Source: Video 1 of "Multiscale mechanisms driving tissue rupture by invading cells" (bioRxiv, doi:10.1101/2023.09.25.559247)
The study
The authors place spheroids of human ovarian adenocarcinoma cells (OVCA433) on a confluent monolayer of human mesothelial cells (ZT, immortalised, from a benign pleural effusion), a model of ovarian tumour spread to the mesothelium. They combine live imaging, force measurement and modelling.

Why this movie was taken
It is part of the basic, high-resolution description of the monolayer's cell-cell contacts under a spheroid, with no perturbation named. Left panel: brightfield, labelled "Spheroid". Right panel: E-cadherin tdTomato, expressed in the mesothelial cells only, marking this cell-cell adhesion molecule; colour codes intensity (black/dark orange low, yellow/white high; bar between panels). The substrate appears to be fibronectin-coated glass. Spinning-disk confocal, 60x; one frame per 3 min, printed clock 0 to 312 min. A scale bar is drawn, but its length is not stated for the video (5 µm in the related figure). Red and green arrows in some frames are added by the authors.

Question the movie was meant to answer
What happens, if anything, to the mesothelial cell-cell contacts and their E-cadherin while a spheroid sits on the monolayer, where and when?

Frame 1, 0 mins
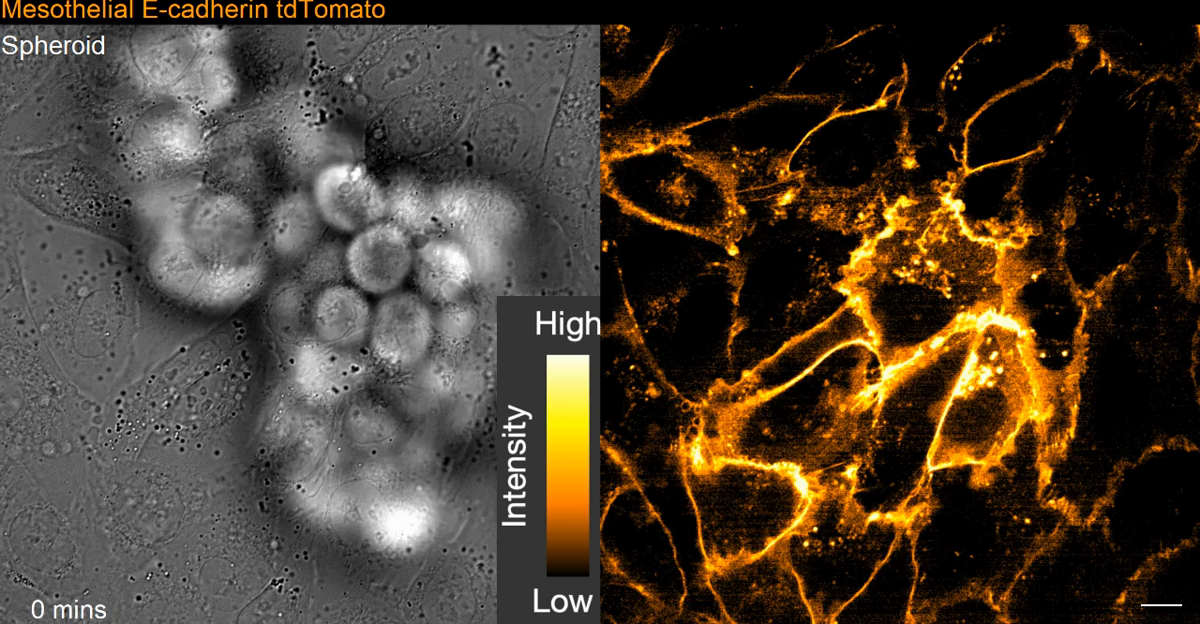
The mesothelium is a thin sheet of flat cells lining the peritoneal cavity, and ovarian cancer clusters must get through it to reach the tissue beneath. In such sheets, E-cadherin molecules on neighbouring cells bind each other and connect through catenins to actomyosin, so each junction both seals the sheet and carries tension. Junctional E-cadherin is also continually internalised and recycled. The experiment asks whether the tumour cells above disturb these contacts.

At the start, the OVCA433 spheroid is a loose, lobed cluster of rounded cells, several above the focal plane, resting on spread mesothelial cells with little sign of having flattened into the layer. The monolayer still looks largely joined: E-cadherin outlines many cells, as thin lines in some places and broad, ragged bands in others. Broad bands may be overlapping or obliquely seen membranes. The strongest junctions, including a thick arched one, lie beneath the main spheroid lobe, where some cells also hold bright puncta, probably endocytic or secretory vesicles.

That enrichment could be an early response to the spheroid, but uneven reporter expression would look similar, and one frame cannot separate them. Dark areas are mostly cell interiors, or possibly low-expressing cells, so they cannot yet be called gaps.

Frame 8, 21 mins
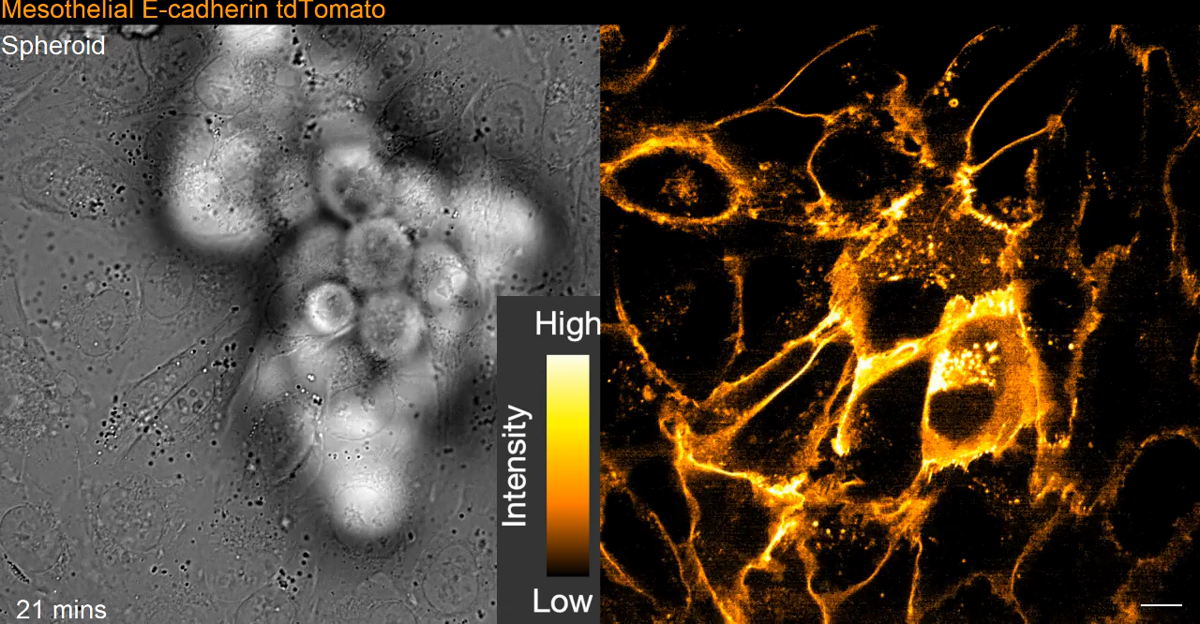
The mesothelial cells under the spheroid are remodelling their contacts within 20 minutes, while the tumour cells above remain rounded and the cluster shifts only slightly. The thick arched junction has lost its smooth outline, and E-cadherin there now forms short teeth across the cell edge, with a similar fringe at the same cell's opposite end. In other cell sheets, such patterns mark junctions pulled at right angles by actin bundles, so local tension is a plausible guess; interdigitating membranes would look similar. Nearby, a rounded contact has been replaced by straighter, broken strands, while outlying junctions mostly persist.

The brightest cell's puncta now form a dense cluster beside a dark oval, probably the nucleus, suggesting Golgi or recycling endosomes. Its diffuse cytoplasmic signal favours high reporter expression as part of its brightness. A small focus change may contribute to these differences, and the new dark patch beside it is not yet evidence of a gap.

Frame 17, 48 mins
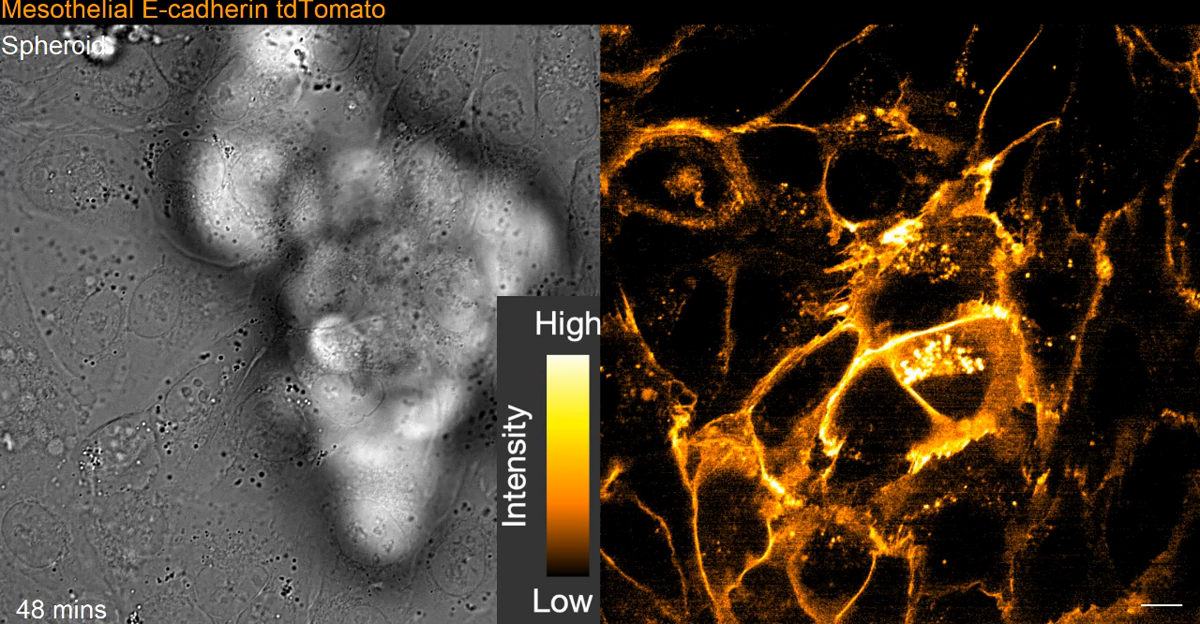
The mesothelial cells are still rearranging their contacts rather than simply losing them. Along the brightest cell's upper edge, the broad toothed junction narrows by 48 minutes into a smoother, nearly continuous E-cadherin line with only short teeth at one end, while the opposite edge stays strongly toothed. Its contact with the darker neighbour first curves, then becomes a straight oblique line. In other epithelia, linear junctions run beside parallel actin bundles, so tension has probably been redirected along this edge; membrane overlap or focus could also contribute.

Two long strands nearby reorganise into a curved cell outline by about 36 minutes, and the cell above develops finger-like projections along one margin, perhaps retraction fibres or pulled contacts. The perinuclear puncta persist, giving no clear sign of increased internalisation.

The tumour cells' individual outlines blur into a granular mass, suggesting compaction or flattening, though a focus shift could look similar. No definite opening in the monolayer is visible.

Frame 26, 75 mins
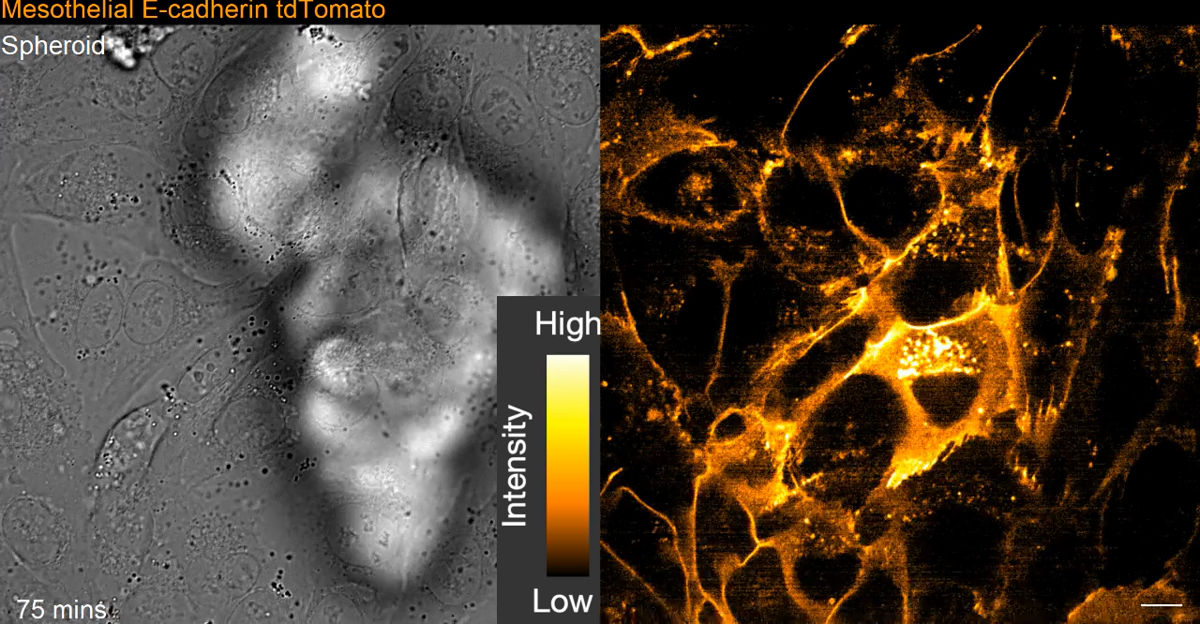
Beneath the spheroid, the mesothelial cells keep reshaping their contacts, with different edges changing in opposite ways. The cell above the brightest one loses its ragged, finger-bearing flank and bright patch, and by 72 minutes E-cadherin there forms a straighter, narrower line meeting the contact between two neighbours. This favours reorganisation of an existing junction, probably by actomyosin pulling it taut, over progressive detachment.

In the brightest cell, the thin oblique line gives way from about 60 minutes to a broad, diffuse band, while the upper junction stays strong mainly along its middle and the opposite edge keeps its teeth. Dispersed E-cadherin or overlapping membrane could explain the band. Another strand's bright tip peaks near 57 minutes, then is lost.

A small ring of E-cadherin appears at a junction cluster by 75 minutes; it may be a small gap or a membrane fold. Monolayer nuclei now seem visible through the spheroid, so a lower focal plane probably contributes to these changes and weakens my earlier suggestion of compaction.

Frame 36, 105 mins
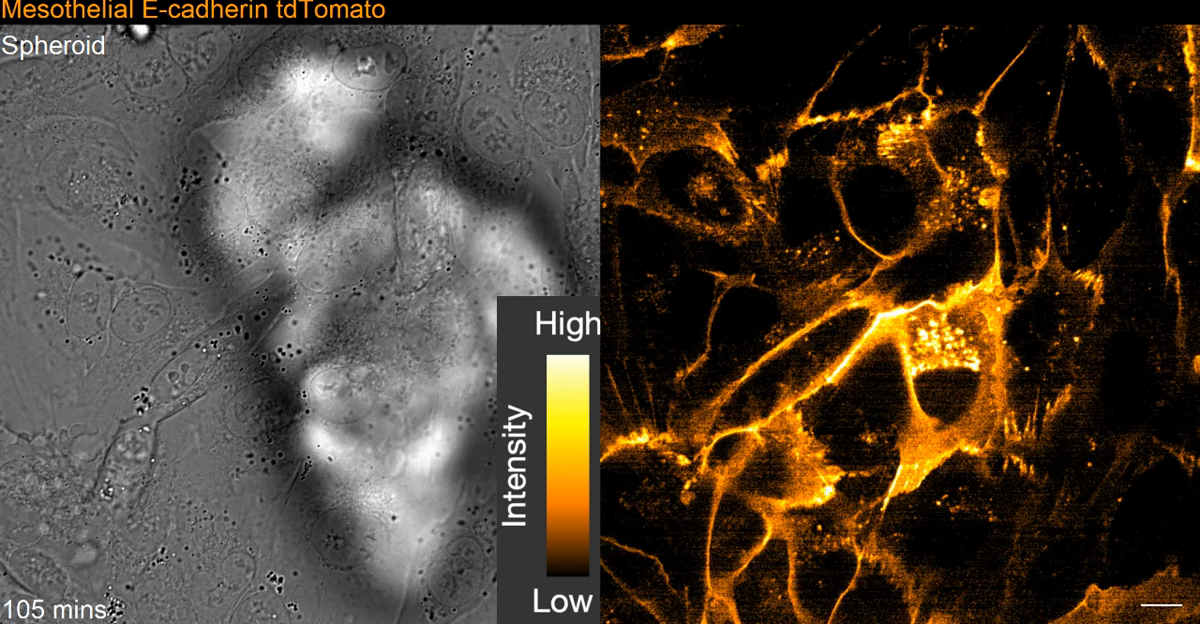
The mesothelial cells now sharpen some contacts into long, straight lines while pulling others into fringes. From about 90 minutes, the two ragged junctions running from the brightest cell to beyond the spheroid's edge become smoother and continuous, flanking a narrow cell region. Brightfield shows a cell drawn out along the same axis toward the spheroid. Actomyosin aligned with these edges probably straightens them; whether the tumour cells drive this is unknown without a spheroid-free control.

In the brightest cell, the diffuse oblique band sharpens back into a narrow line, so its earlier broadening was reversible. The small ring narrows by 84 minutes and resolves into an arched edge by 96, favouring a fold or a brief opening that closed.

Farther up, a continuous contact turns into perpendicular teeth by 90–99 minutes, then thins to sparse spikes at 105. This may be local junction weakening, or remodelling partly out of focus; no lasting gap is established.

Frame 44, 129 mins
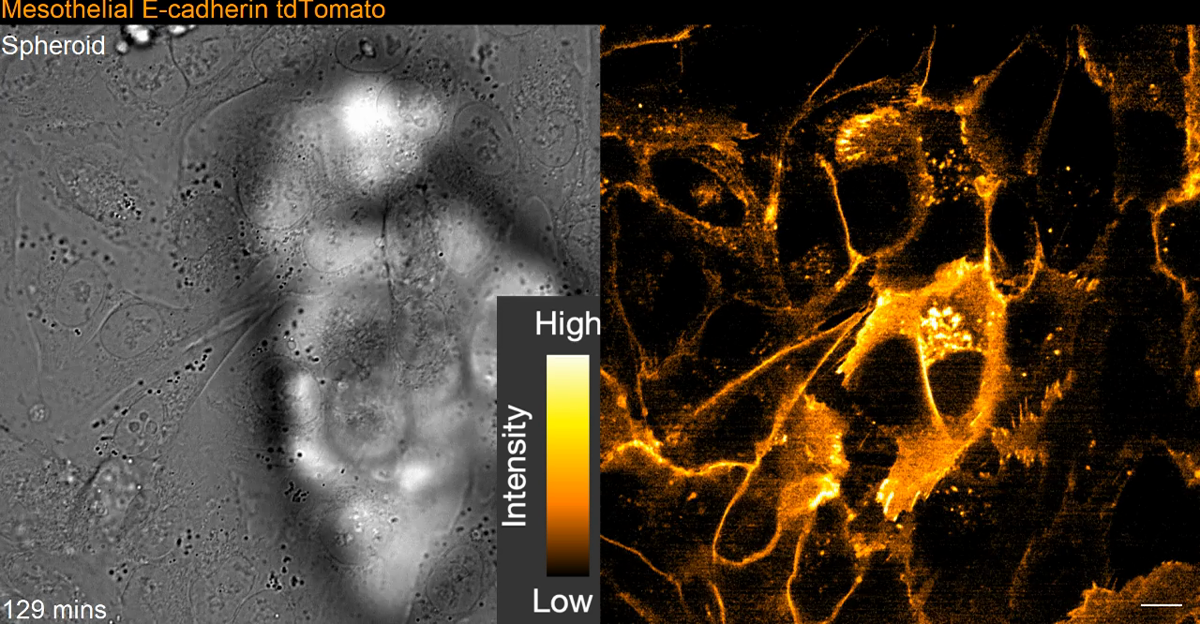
The brightest mesothelial cell is now coming apart from its elongated neighbour under the spheroid, the clearest junction separation so far. At 108 minutes small dark slits open along their shared E-cadherin line, near the corner where several cells meet. By 114–120 minutes they merge into a cleft, leaving a thin, smooth line on the neighbour and a blunt, ragged margin on the brightest cell, still apart at 129 minutes. The straightening described at 105 minutes therefore preceded failure of this contact.

Slits that merge suggest local loss of cadherin bonds under tension, with each cell then recoiling. Straight fibres converging on the spheroid's edge in brightfield fit a pulling load, though its source is unknown. The cleft could still hold unlabelled or low-expressing membrane, so exposed substrate is unproven.

The same cell's upper junction also loses its sharp line by 126–129 minutes, becoming broad and toothed. Its perinuclear puncta cluster more tightly, without obvious vesicle accumulation at the cleft that would point to endocytosis.

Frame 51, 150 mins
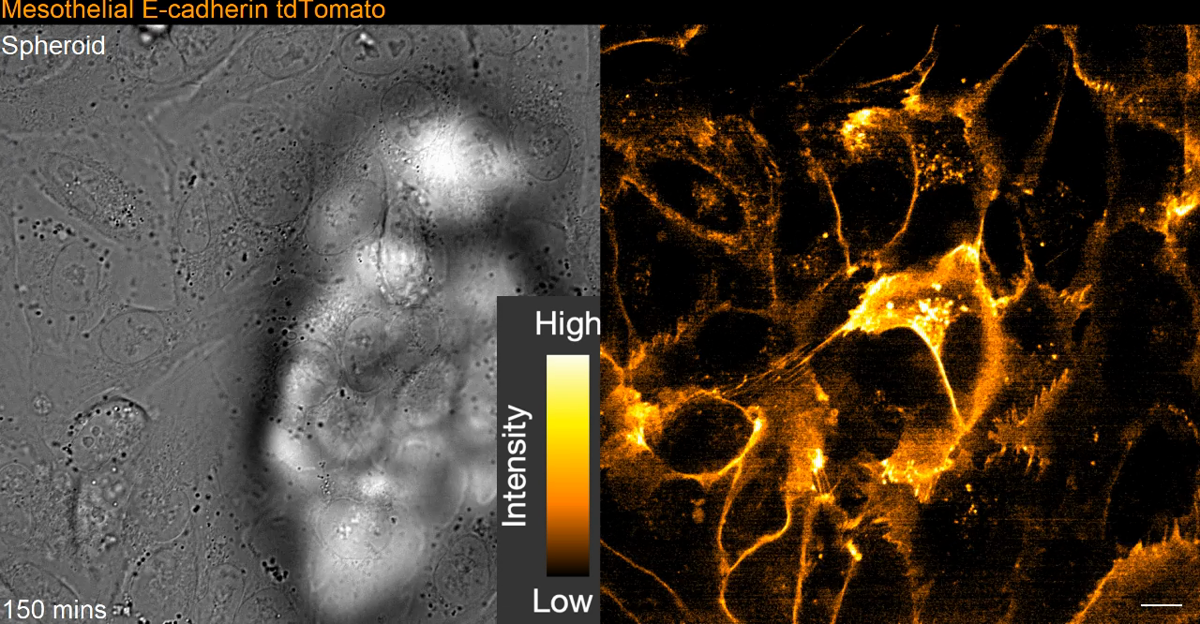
The elongated mesothelial cell loses its extension toward the spheroid and recoils, turning the local separation into a larger retraction. Its two long E-cadherin borders still reach the brightest cell at 132 minutes. By 135 the tip has already pulled back more than halfway, leaving faint, thin strands, and by 138 the cell has a rounded outline beyond the spheroid's edge, where brightfield shows a thicker, contracted body. So abrupt a shortening after a long straight phase suggests that stored actomyosin tension was released once adhesion gave way. The strands resemble retraction fibres, still tethering the cells and carrying E-cadherin at 150 minutes. In the same two steps the ruffled E-cadherin sheet of the cell alongside tears into fingers, so the release reaches a neighbour. This strengthens the pulling interpretation, but does not show whether tumour cells or mesothelial contractility supplied the load.

The brightest cell's ragged side draws into a point where the strands attach, while its oblique internal line persists. Diffuse E-cadherin signal in part of the vacated region suggests that other membrane remains there, so bare substrate is still unproven. Above, the upper spheroid lobe shifts and one tumour cell's outline becomes rounder, mostly after the recoil.

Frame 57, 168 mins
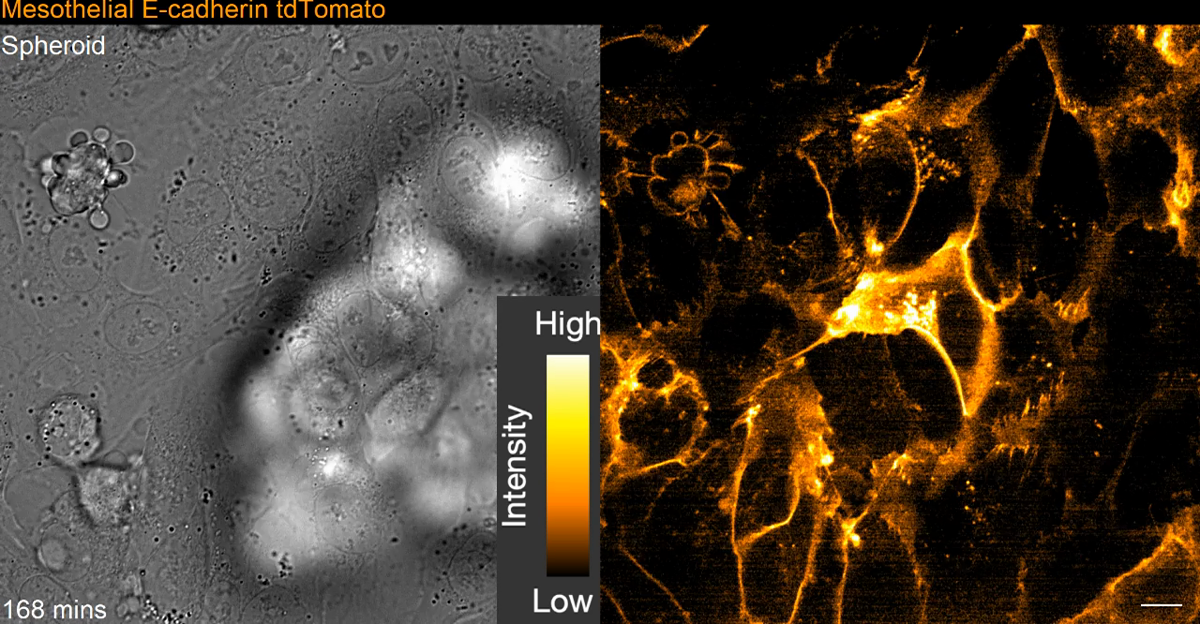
Two mesothelial cells outside the spheroid's brightfield edge contract abruptly between 162 and 165 minutes. One, still flat and elongated at 162, has a scalloped outline by 165 and by 168 is a dense body covered in round blebs, with thin fibres left behind. E-cadherin outlines the blebs, so here it marks free plasma membrane rather than adhesion. Sudden shrinkage with blebbing suggests apoptosis, though violent actomyosin contraction could look similar without a death marker; mitotic rounding is usually slower and smoother. The other, a weakly labelled cell beside the recoiled one, shortens to a compact, granular body, and clear bulges swell around it. Their timing hints at a shared trigger, but coincidence is possible and the tumour cells cannot be blamed from this.

The recoiled cell rounds further, and a small dark hole opens along its bright edge from about 156 minutes, possibly a fold or bleb. Its tethers thin and merge into one strand, now reaching a neighbouring junction, so its link to the brightest cell is largely lost. The brightest cell's broad lower lobe also withdraws, leaving a thin arched border. The spheroid's lower lobe advances toward this retracted region while the upper lobe shifts away, so the cluster stretches.

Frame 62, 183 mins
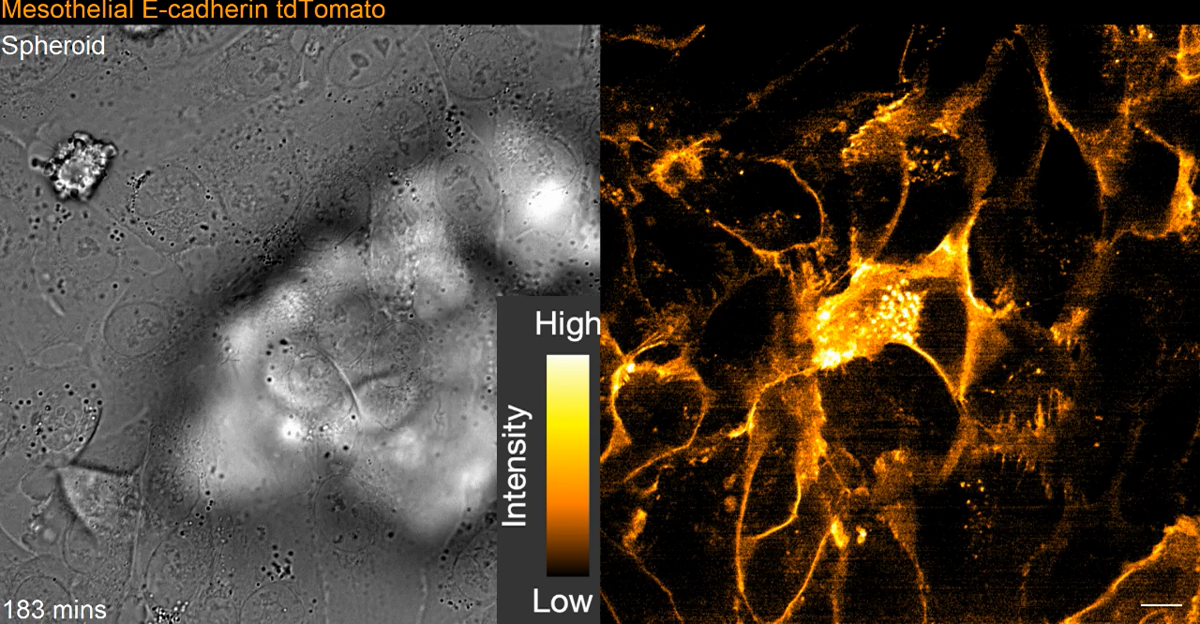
The recoiled mesothelial cell begins to recover rather than collapsing like the blebbing cell farther off. Its rounded body looks flatter in brightfield by 183 minutes, and its E-cadherin outline loses the small hole and grows irregular, spiky margins that suggest respreading. A thin process again reaches toward the junctions near the brightest cell, so the link I called largely lost may be re-forming.

The weakly labelled cell beside it stays compact, and clear bulges keep swelling and collapsing around the two cells, changing shape from one frame to the next. The most distinct, an E-cadherin-lined bulge at the end of the process at 177 minutes, is gone by 180. These are probably pressure-driven blebs that contraction repeatedly inflates and cortex then retracts; which cell makes each one is not always clear.

The collapsed cell instead shrinks into a dense, crumpled body as its large blebs disappear, strengthening the case for apoptosis without proving it.

The brightest cell's pointed side broadens and its puncta spread, while its opposite arched border narrows inward, suggesting redistributed tension. A bordering cell's straight contact bows into an arc with fringes below. Meanwhile, the spheroid's lower lobe spreads farther toward the retracted region, perhaps using weakened contacts there, but timing alone does not show cause.

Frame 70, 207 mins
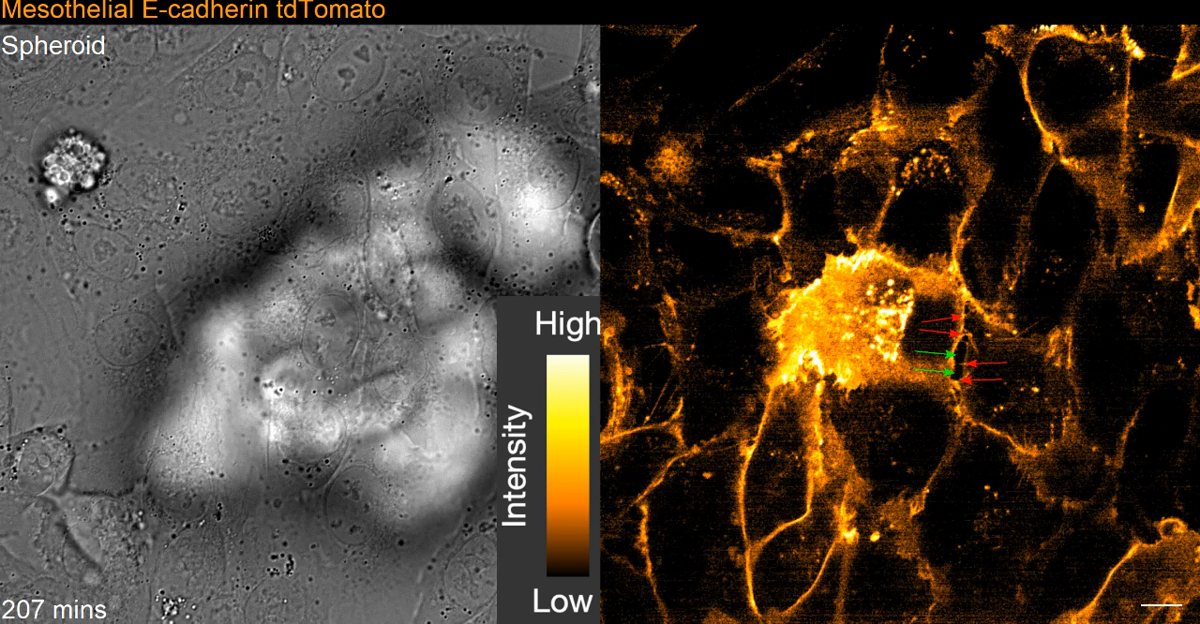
The brightest mesothelial cell now spreads on one side while its junction on the opposite side begins to open. Its ragged flank, pointed at 150 minutes, advances into the vacated region as a broad sheet with bright, lobed edges, mostly between 192 and 204 minutes. Its lower arched border loses its sharp line to a diffuse, toothed skirt. This resembles actin-driven protrusion of a newly freed edge and could help cover a gap, though it may overlap neighbouring membrane.

On the far side, the bright corner fades and the E-cadherin line, continuous at 198 minutes, shows its first small break at 201, where the authors place their first arrow. By 204-207 it is thin and beaded, and the break has lengthened into slits. The earlier failed junction also began with slits, so this may be another separation starting; a slight focus change could contribute to the dimming.

The recoiled cell continues to flatten, but its process toward the brightest cell breaks up by about 195 minutes, so re-formation of that link was not sustained. The collapsed cell becomes a cluster of small spheres, further favouring apoptosis.

